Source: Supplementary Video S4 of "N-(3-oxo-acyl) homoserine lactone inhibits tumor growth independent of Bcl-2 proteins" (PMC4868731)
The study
The authors test how C12, a quorum-sensing molecule made by the bacterium Pseudomonas aeruginosa, acts on tumour cells in culture and on tumours in mice, and which host proteins matter for this.

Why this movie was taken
It is part of a set following mitochondria in live A549 human lung carcinoma cells with C12 or DMSO. Cells expressed matrix-targeted GFP (filmed in a companion movie) and were perfused at room temperature with saline containing 20 nM TMRE, a dye that reports mitochondrial membrane potential. This movie shows TMRE only (red). Confocal time series, 60x oil objective, single panel. The printed clock runs from 00:00 to 15:10, read as min:s, about 10 s per frame. C12 dose and time of addition are not stated for this movie; no scale bar is visible in the frames seen.

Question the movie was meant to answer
Do mitochondrial TMRE signal and mitochondrial shape change or stay the same during C12 treatment, and if they change, when and where?

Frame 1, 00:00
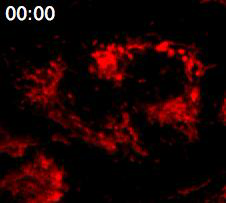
These A549 lung carcinoma cells are keeping their mitochondria energized. The respiratory chain pumps protons out of the matrix, leaving the inside strongly negative, and that voltage helps drive ATP synthesis, calcium uptake and protein import. TMRE is a permeant cation that gathers in the matrix according to this voltage, so its retention reports membrane potential, although local brightness also depends on how many mitochondria are packed into the optical section.

At 00:00 mitochondria in several cells hold TMRE well above the nearly empty cytosol. In the central cell they wrap around a large dark space, probably the nucleus, with dense clusters at its sides and a thin chain of rounded bodies along one edge. Next to it, mitochondria form short rods and threads, in places lined up in strands, probably along microtubules. Shape therefore already varies: the rounded bodies could be fragments or tubules cut in cross-section, so they cannot be credited to C12, especially as its time of addition is unknown.

In other work, C12 depolarized mitochondria in several mammalian cell types. If it does so here, TMRE should leak out of the matrix; if fission or swelling follows, threads should become dots or rings. This frame is the polarized reference.

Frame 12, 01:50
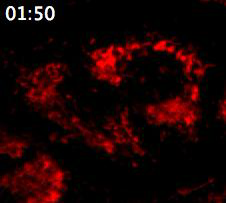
The mitochondria stay energized for these first two minutes: dense clusters beside the probable nucleus still hold TMRE, the cytosol remains nearly empty, and no cell shows a sustained, general loss of signal. The proton gradient is therefore broadly maintained, though small voltage changes could go unseen in packed clusters.

Shape is beginning to change in places. In the strand-like population, a thread near its end stays largely continuous until about 01:10, then looks shorter and beaded by 01:50. In the cluster at the far end of those strands, rods give way to curled, loop-like profiles from about 01:30. An isolated thread near the field's edge now has thicker ends joined by a thin bridge. Early constriction, fission or swelling could produce these forms, but so could ordinary movement or a slight focus shift. If real, the remodelling precedes any obvious depolarization; its link to C12 remains open.

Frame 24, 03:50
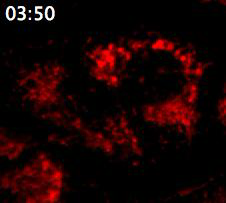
The mitochondria are still holding their membrane potential while shifting about locally. In the central cell, clusters and the chain of rounded bodies around the probable nucleus keep their TMRE and nearly the same positions, and the cytosol stays almost empty, so no abrupt depolarization has spread through the cell. The neighbouring strands and the cluster at their far end look about 15 to 20% dimmer by 03:50, but matrix GFP in the companion movie of these same cells dims by almost the same fraction. The mitochondria have therefore probably slipped slightly out of focus rather than lost voltage.

From about 02:10 the cluster beside the nucleus shows a clearer tapering extension at its outer corner, which persists to 03:50. Matrix GFP shows thin mitochondrial threads at this corner from the start, so these are probably existing threads lining up, perhaps along microtubules, or tilting into the optical section.

The earlier hints of fission or swelling now look weaker: the isolated thread stays joined rather than splitting, and the curled profiles in the far cluster give way to an irregular mesh instead of stable rings. Ordinary mitochondrial movement explains most of this.

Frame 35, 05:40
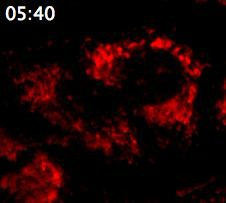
The mitochondria remain energized at nearly six minutes: those around the probable nucleus still concentrate TMRE, and the cytosol stays almost empty. The dimming suspected earlier in the strands and their far cluster has not progressed; by 05:40 that cluster is at least as bright and its mesh is better resolved, so focus explains the dip better than a sustained voltage loss.

The central cell shows small local changes. A rounded body at the inner tip of one perinuclear cluster loses signal gradually and is barely distinct by 05:40, while its neighbours stay bright. Its matrix GFP fades in parallel in the companion movie, so this mitochondrion has most likely moved or tilted out of the optical section rather than depolarized. One of the faint spots over the nucleus weakens together with its GFP over the same period, which fits the same explanation. The tapering extension of the other cluster has become patchy, probably as its mitochondria shift or tilt. None of this spreads into cell-wide depolarization or fragmentation.

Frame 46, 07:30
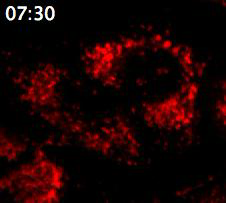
The mitochondria are taking on a more granular form while most stay energized, and at the end of this interval the first ones begin to lose their membrane potential. In the central cell, the dense perinuclear cluster opens gradually into small bright grains from about 06:20. The strands next door look more beaded by 07:00, and matrix GFP in the companion movie of these cells also shows threads giving way to separate bodies, with TMRE per body still near its starting level. That fits shortening before depolarization, perhaps by Drp1-driven fission, although a focus change could add to it. The packed cell nearby still shows threads, so the change is not uniform.

The chain along the nucleus tells a different story. Its elongated group still holds TMRE along its length at 07:10, then loses it from one part after another, leaving only one bright rounded body and a fainter neighbour by 07:30. Matrix GFP keeps the whole group in place and in focus, so these mitochondria have not divided or moved away: some have released their TMRE. Averaged over the chain, TMRE relative to GFP has fallen by about a third. The isolated thread near the field's edge is also broken into spots by 07:30.

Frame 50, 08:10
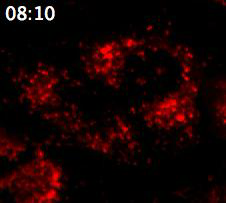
Mitochondria in the central cell are now losing their membrane potential a few at a time, while most of the strand-bearing cell stays energized. In the chain along the nucleus, the rounded bodies fade in sequence: one is gone by 07:40, and its two neighbours dim by 07:50 and are reduced to faint haze by 08:00. Only the body at the near end of the chain stays bright. In the companion movie the same bodies keep their matrix GFP and their positions, so they have neither moved out of the section nor ruptured. TMRE relative to GFP along the chain falls to about a third of its start in roughly 50 s. A proton leak or permeability-pore opening in individual mitochondria could release the dye this quickly, and the haze probably includes that dye.

The loss is spreading along the nuclear flank, where TMRE relative to GFP has fallen to about half by 08:10, and less strongly into the nearer perinuclear cluster, whose outer flank turns hazy. The other cluster, the strands and their far cluster still hold nearly all of theirs. The isolated thread near the field's edge also nearly fades. Depolarization is therefore beginning mosaically rather than cell-wide; recovery in place would suggest transient flickers.

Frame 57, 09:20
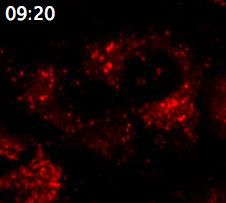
Depolarization is spreading through the mitochondrial population, faster in some cells than in others. In the central cell, the bodies along the nuclear flank between the two clusters lose TMRE by 08:30, and the bright body left at the near end of the chain fades too. Their matrix GFP stays put as distinct bodies in the companion movie, and TMRE shows little recovery in place, which weakens the transient-flicker idea. One perinuclear cluster thins to a few bright bodies, while the other keeps most of its TMRE, though more granular.

The neighbouring strands now go as well, and quickly: TMRE relative to GFP falls from about 90% of its start at 08:10 to a little over half by 09:00, leaving haze with scattered spots at 09:20. Their far cluster follows later and has lost only about a fifth. The haze is not simply mitochondria out of focus, because the GFP bodies within it remain sharp. It is more likely TMRE that has left the matrix, perhaps bound to other membranes, plus what weakly polarized mitochondria retain.

The densely packed cell keeps its TMRE and breaks up into clearer rods and grains from about 08:50. It shows no matrix GFP, so its mitochondria cannot be followed independently. The surviving bodies may have lower proton leak or a higher permeability-pore threshold.

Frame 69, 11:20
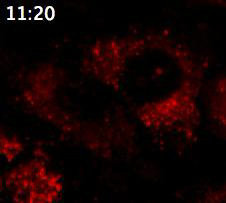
Depolarization advances through the last energized part of the strand-bearing cell, while the densely packed cell holds its potential without an obvious loss. In the first, bright bodies in the far cluster persist to about 10:00, then sink into haze by 11:00, with only scattered spots left at 11:20; TMRE relative to matrix GFP there is down to about 60% of its start. In the central cell, one perinuclear cluster exchanges its few bright bodies for fine, dimmer grains by 10:00 and then holds steady at a little under half. The other still holds most of its TMRE, so the loss is uneven.

The haze surrounds but spares the probable nuclei. Matrix GFP still shows sharp mitochondria throughout, and the remaining fine grains in the depleted cluster no longer line up with them. The haze is therefore not blurred mitochondria, and the grains are not clear evidence of surviving ones. Because freely dissolved TMRE should also enter the nucleus, much of the residual dye is probably bound to membranes outside the matrix, such as the endoplasmic reticulum.

In the packed cell, the rounded bodies and mesh that replaced its threads persist with little further loss. Granular form and potential can evidently coexist there, although tilt or focus could mimic the shape change.

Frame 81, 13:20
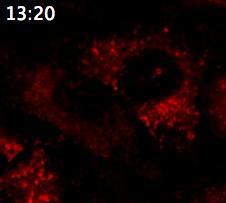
The strand-bearing cell is finishing its depolarization while the packed cell dims along one side only. In the strand-bearing cell the last bright bodies fade one after another, leaving almost uniform haze by 13:20. Matrix GFP in the companion movie still shows distinct mitochondria inside that haze, so the organelles remain but few, if any, hold a strong potential. The haze barely clears and still spares the probable nucleus, which fits dye bound to membranes outside the matrix.

In the packed cell, mitochondria along the flank facing the strand-bearing cell dim sharply between 11:40 and 12:00 and do not regain their signal; by 12:30 that flank has lost almost half of what it had at 11:20. Those deeper in the cell lose less than a tenth, no more than TMRE fades in vehicle-treated cells. The flank may have depolarized, but a retracting or tilting cell edge could look the same, and this cell has no matrix GFP to separate them. The small cluster beside it keeps its TMRE, so general bleaching is unlikely.

The central cell has nearly plateaued: one cluster keeps its dim grains, the other still holds most of its TMRE, and a rounded body stands out at its outer corner. Cells and regions therefore still differ in how much dye they retain.

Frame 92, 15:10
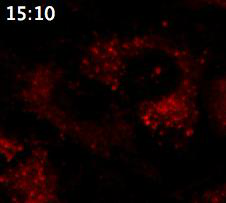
The mosaic loss of potential has largely run its course, and what follows is a slow common fading. In the packed cell, grains stay distinct until about 14:30, then dim and blur by 15:10. TMRE fades slightly in the other cells too, and matrix GFP falls by a similar fraction over the last minute in the companion movie, so focus or bleaching explains this late step better than further depolarization. The strand-bearing cell stays hazy with a few faint spots, showing no clear recovery, and the small cluster beside the packed cell still keeps its TMRE.

In the central cell, the better-retained cluster thins at its outer margin, leaving a bright core beside the nucleus and separate rounded bodies. Its remaining bright grains no longer match the few GFP-bearing mitochondria there, so they may belong to a neighbouring cell with little GFP, or lie outside mitochondria.

By now TMRE relative to GFP is about 30% of its start along the chain and 45 to 55% in the flank, strands and two other clusters. In the vehicle movie the same ratio ends near 78%, and TMRE stays on the GFP bodies throughout. The collapse that began near 07:20 is therefore beyond what that vehicle field shows, which supports an effect of C12, though its dose and addition time are unknown.

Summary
A549 mitochondria use respiration to keep the matrix electrically negative, and this voltage concentrates TMRE, so retained dye reports polarization. At 00:00 to 05:40 the mitochondria stayed energized as rods, threads and perinuclear clusters over a nearly empty cytosol; small dips in TMRE were matched by dips in matrix GFP and so were probably focus. From about 06:20 they became more granular, mostly while still holding dye. At about 07:20 bodies in the chain along the central cell's nucleus began to lose TMRE, falling to a third of their start relative to GFP by 08:00. The nuclear flank followed by 08:30, the strands between 08:10 and 09:00, one perinuclear cluster by 10:00 and the far cluster by about 11:20. Matrix GFP kept the mitochondria visible in place throughout, so they lost potential rather than leaving the section. The densely packed cell, which has no GFP, became granular from about 08:50, dimmed along one flank by 12:00 and otherwise faded about as much as vehicle cells. The small cluster beside it and much of one central cluster still held TMRE at 15:10.

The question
The movie answers this largely. TMRE signal changes: it is broadly stable at 00:00 and 05:40, failing in the central chain by 07:30, patchy by 08:10 and hazy through the strand-bearing cell by 11:20. TMRE relative to matrix GFP ends at about 30 to 56% of its start in most GFP-bearing regions. Shape changes too, from rods and threads (00:00) to grains and rounded bodies (from about 07:00), but vehicle cells also drift toward shorter bodies, so this part is less specific. The C12 reading rests on file order: this field matches the C12 GFP movie, and the other TMRE movie matches the vehicle GFP movie. In that vehicle field TMRE stays on the GFP bodies and the ratio ends near 78%. This supports C12 as the cause, but it is one field per condition, with dose and addition time unknown. Illumination of the related dye TMRM can by itself trigger reversible permeability-pore flickers in muscle cells [PMC4244163]; here the loss was sustained. In earlier work summarized elsewhere, C12 depolarized mouse fibroblast mitochondria within 5 to 20 minutes [PMC4929476].

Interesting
1. *A spot over the central nucleus brightens more than twofold, yet contains no detectable matrix GFP.* It strengthens gradually from 00:00 to 15:10. A similar-looking spot over a vehicle nucleus does contain GFP and is a mitochondrion. Dye gathering in a nucleolus, or in a GFP-poor organelle, would explain it. Confidence: high that it brightens, low on identity. Test: z-stacks with a nucleolar marker.

2. *Cells and clusters with little or no matrix GFP keep TMRE longest.* The packed cell and small cluster show none, and the retained central cluster little. GFP expression or its illumination might sensitize mitochondria, or this may be chance: the brightest GFP region was among the last to fade, and vehicle GFP cells kept their TMRE. Confidence: moderate on the pattern, low on cause. Test: many fields, with GFP-negative neighbours, low light and cyclosporin A.

3. *In the strand-bearing cell, mitochondria shorten by about 07:30, before TMRE falls near 08:10.* In 143B cells, connections failed when TMRE fell below 34% of normal, through DRP1 and OMA1 [PMC5346411], so this order would suggest another trigger. Confidence: low to moderate, because vehicle cells also shorten and focus contributes. Test: film GFP and TMRE together with and without Drp1, adding FCCP at the end to see whether the remaining haze depends on voltage.

